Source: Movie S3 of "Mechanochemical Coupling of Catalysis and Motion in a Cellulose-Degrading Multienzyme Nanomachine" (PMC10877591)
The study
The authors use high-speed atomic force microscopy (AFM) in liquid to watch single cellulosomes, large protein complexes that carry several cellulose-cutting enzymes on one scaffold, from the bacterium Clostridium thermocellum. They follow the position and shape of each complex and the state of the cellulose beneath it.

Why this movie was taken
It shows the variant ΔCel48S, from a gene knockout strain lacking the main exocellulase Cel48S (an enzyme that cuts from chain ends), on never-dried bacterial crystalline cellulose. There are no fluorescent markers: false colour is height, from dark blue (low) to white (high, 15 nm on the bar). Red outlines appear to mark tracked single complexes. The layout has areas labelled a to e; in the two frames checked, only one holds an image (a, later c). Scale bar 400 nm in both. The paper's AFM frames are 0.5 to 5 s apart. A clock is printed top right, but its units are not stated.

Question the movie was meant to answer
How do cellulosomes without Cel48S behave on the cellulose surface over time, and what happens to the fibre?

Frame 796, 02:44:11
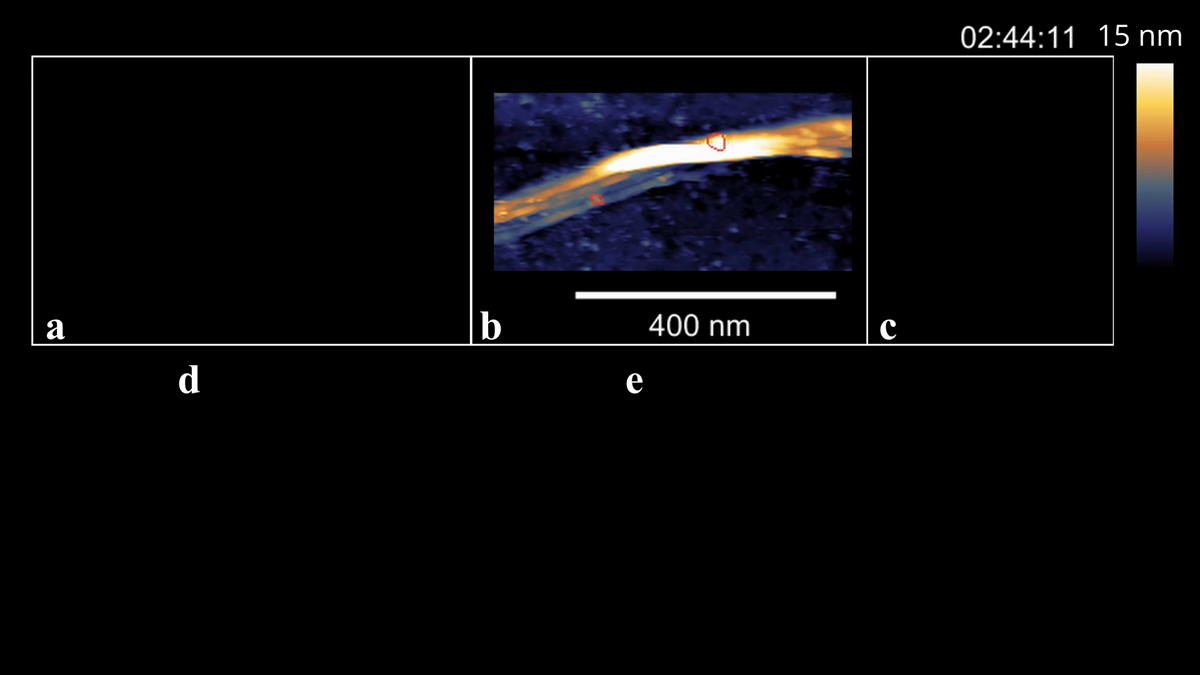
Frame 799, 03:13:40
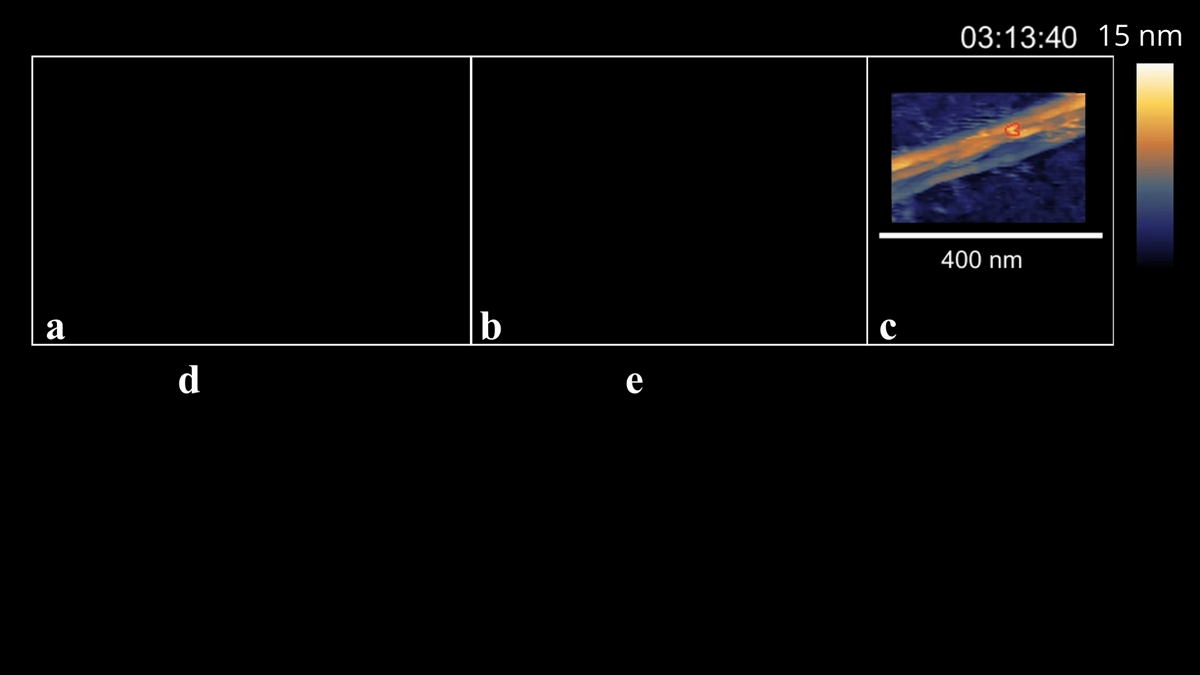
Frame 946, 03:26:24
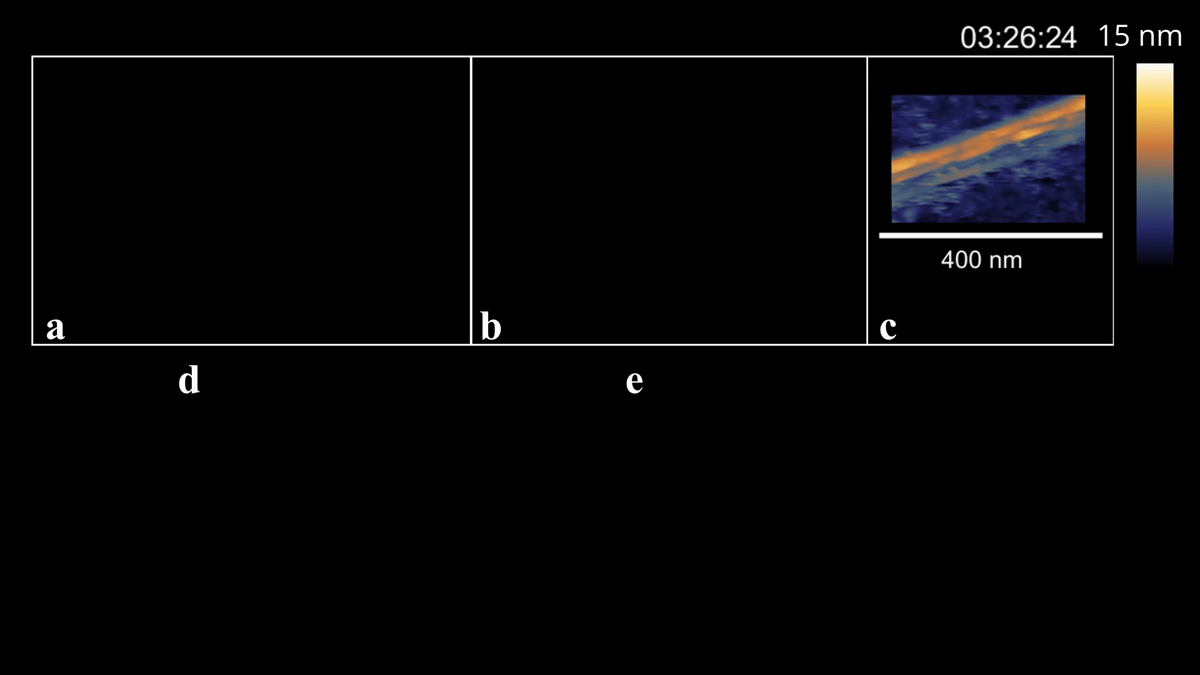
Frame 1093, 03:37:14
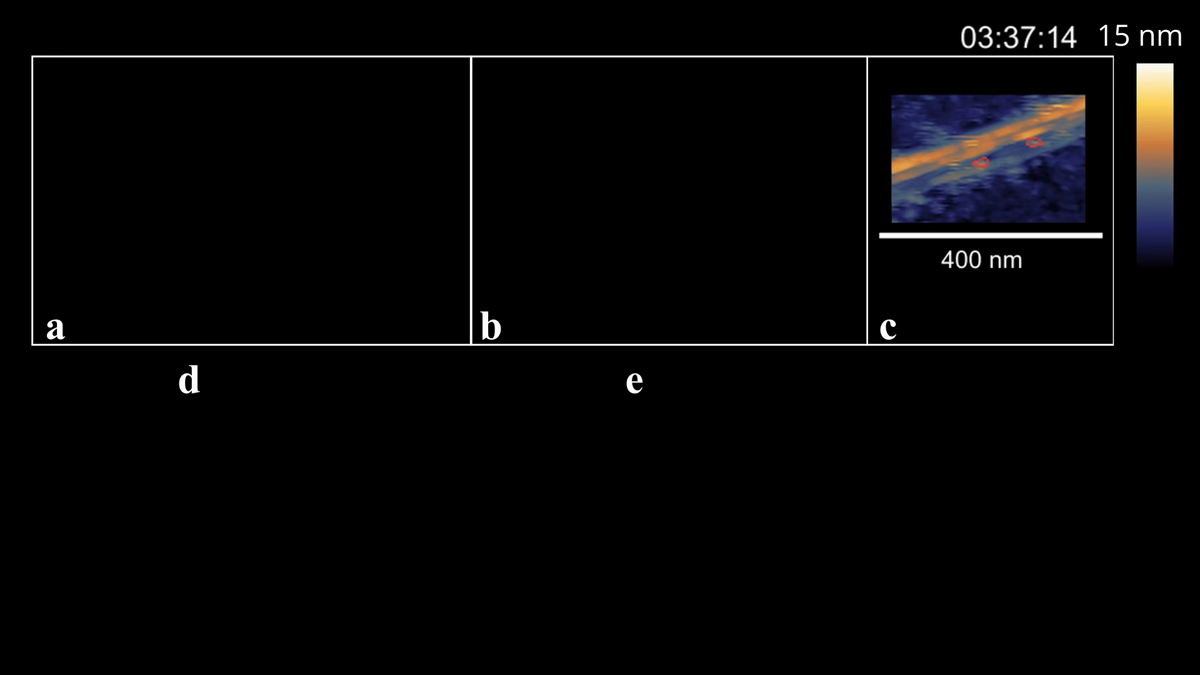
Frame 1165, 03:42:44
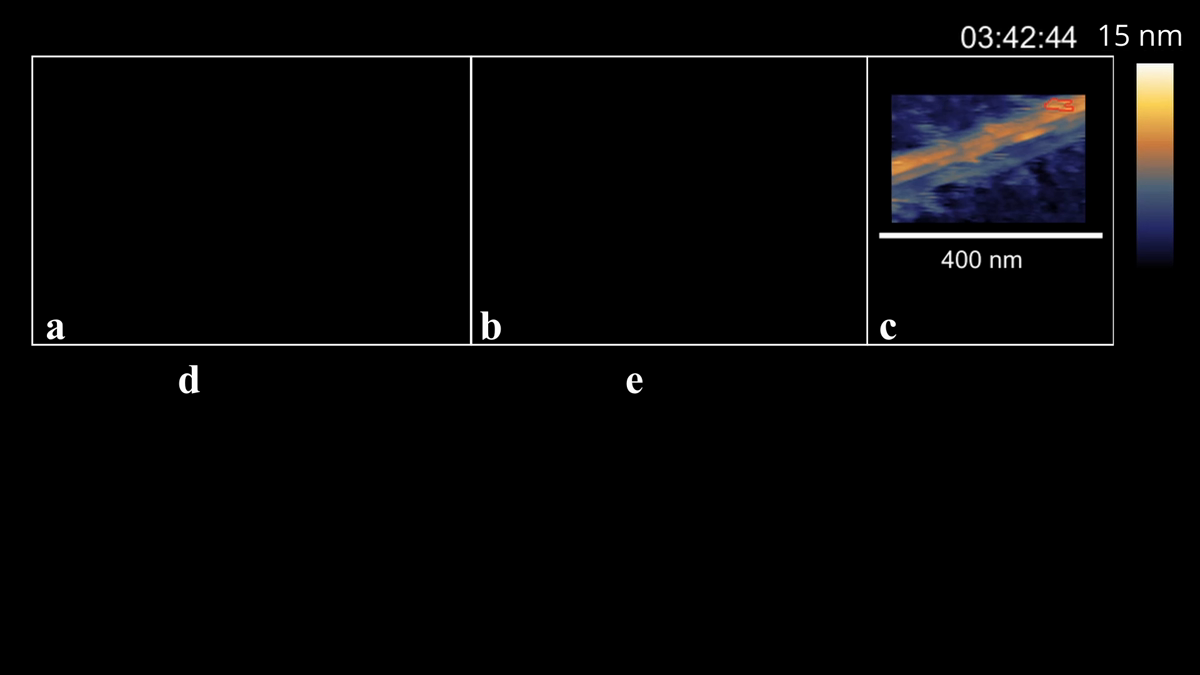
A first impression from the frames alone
Fast, elongated run of about 115 nm in 43 s by a complex lacking Cel48S. Seen: a raised, elongated body lies successively farther along the strand in each view from 03:38:07 to 03:38:50, while the fixed raised patch stays still. If the clock reads h:min:s, this is about 2.7 nm/s. The plotted tracks that close the movie average only about 0.12 nm/s of path. Established: Cel48S is the dominant processive exocellulase, so a fast directed run is not expected without it. Inference: minor exocellulases, processive family 9 enzymes, one-dimensional diffusion through the binding module, or pushing by the tip could each drive it. If real and catalytic, the other enzymes can move a whole complex, and Cel48S loss mainly makes runs rare.

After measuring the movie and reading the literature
Apparent fast cellulosome run cannot be tracked securely
In one sequence, raised bodies lie farther and farther along a cellulose strand over 43 seconds, but views are too far apart and body size changes too much to show that one enzyme complex ran without its main motor enzyme; separate visiting complexes are more likely.

First, what could not be tested: whether the bodies are one complex, and what moved them. That needs raw trace and retrace scans, faster views and inactive complexes.

The cellulosome of Clostridium thermocellum is thought to move along cellulose by means of its main exocellulase, Cel48S. The source paper finds 0 movers among 1066 complexes lacking it. The first reader saw one possible exception.

The positions are real. In one sequence, the authors' four outlines are centred at 154, 182, 210 and 267 nm along the upper strand within 43 s, and drift is at most 0.3 pixel. But background subtraction adds an unmarked body at the starting site in the two preceding views. Over six views the centres read 166, 161, 160, 170, 203, 270 nm: it sits for 32 s, then shifts in two intervals, the last 67 nm in 11 s.

Size speaks against one body, though not decisively. Volume falls seven- to eight-fold at the last link, a change matched by none of 42 same-place pairs. The red line hides part of that body, however. Using uncovered height and outlined area the fall is about 3.7-fold, within the range of sitters. The authors' outline areas alone change only 1.5- to 1.6-fold, within the range of one native run. Stretching to 107 nm and overlap with earlier positions also occur in native movers.

Chance is enough, but only just a neutral test. Strict linking finds one chain; shuffled views give at least one in 24% of trials, randomised positions in 59%. Loose linking finds more chains than shuffling (11 against 3.8, P = 0.008), so neighbouring views are related, by sitting, noise or sliding. The body sits where the strand is most visited. In one reverse sequence, two separate bodies precede a similar long one. Two of the four bodies, and 76 of 118 elongated segments, lie closer to the image rows than to the strand, which suggests smearing by the tip. Views about 10.7 s apart fall below the paper's own minimum rate for telling a moved complex from a new one.

No strand loss is detected, so nothing here points to catalysis; removal of a few chains would be invisible. The paper plots ΔCel48S distances to about 36 nm and speeds to 2.9 nm/s, so a fast step is not new and only the joined 113 nm would be.

I judge separate or clustered visitors most likely (60%), then tip pushing or passive sliding (15% each), then a catalytic run (7%).

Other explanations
A. One complex or cluster pushed or stretched by the tip, about 15%. For: 2 of 4 bodies and 76 of 118 elongated segments lie closer to the image rows. Against: a small body at about 60 nm and the fixed patch are not displaced. Scan direction and force are unknown.

B. One complex sliding passively by its binding module, about 15%. For: sequences occur in both directions; no track loss; ΔCel48S displacements to about 36 nm are plotted; outline areas are compatible with one body. Against: 32 s sitting, then 67 nm in 11 s, with a large fall in height.

C. Catalytic run by other processive enzymes, about 7%. For: Cel9K, Cbh9A and processive endoglucanases exist; native speeds reach 4 nm/s; stretching resembles native crawl. Against: no degradation detected (removal of a few chains would be invisible), 1 reverse sequence, and the paper's 0 movers of 1066.

D. Other, including outlining error, about 3%.

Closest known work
PMC10877591 (source, opened) is nearest. Same: native cellulosomes travel up to 120 nm, stretch and compress, with speeds to 4 nm/s. Differs: states no ΔCel48S movement. What would be new, if one complex: a ΔCel48S displacement of about 113 nm, against about 36 nm plotted. This is not established.
PMC8576811 (passages read): AFM of complexed and dispersed enzymes; dispersed-cellulosome degradation events have a median length of 18 nm; the passages show no ΔCel48S tracking.
PMC5651568 (passages read): other exo- and processive enzymes of the cellulosome; no motion.
PMC13315674 (passages read): binding module of a fungal cellulase; the passages concern binding, not sliding.
PMC8390518 (title and abstract opening only): processive runs of single TrCel7A.
Five searches found no paper on runs of ΔCel48S cellulosomes.

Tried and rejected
Colour-to-height lookup failed twice (colour bar sampled off its edge); fixed in a check, where red- and green-channel heights agree within 0.4 nm. Drift: rejected, at most 0.3 px. View at about 38:28: not in the decoded frames. Strand thinning: none. Nearest-neighbour linking of all outlines gives 89 steps over 20 nm in panels a-c (35, 29, 25), but it joins different molecules and includes mask failures, so it shows neither motion nor its absence. My earlier use of overlap and of sitting first as refutations was withdrawn: native movers do both. Movie S4 area control is mixed: successive change at most 1.67-fold (a), 1.38-fold (b), 4.56-fold (c, possibly a mask failure).

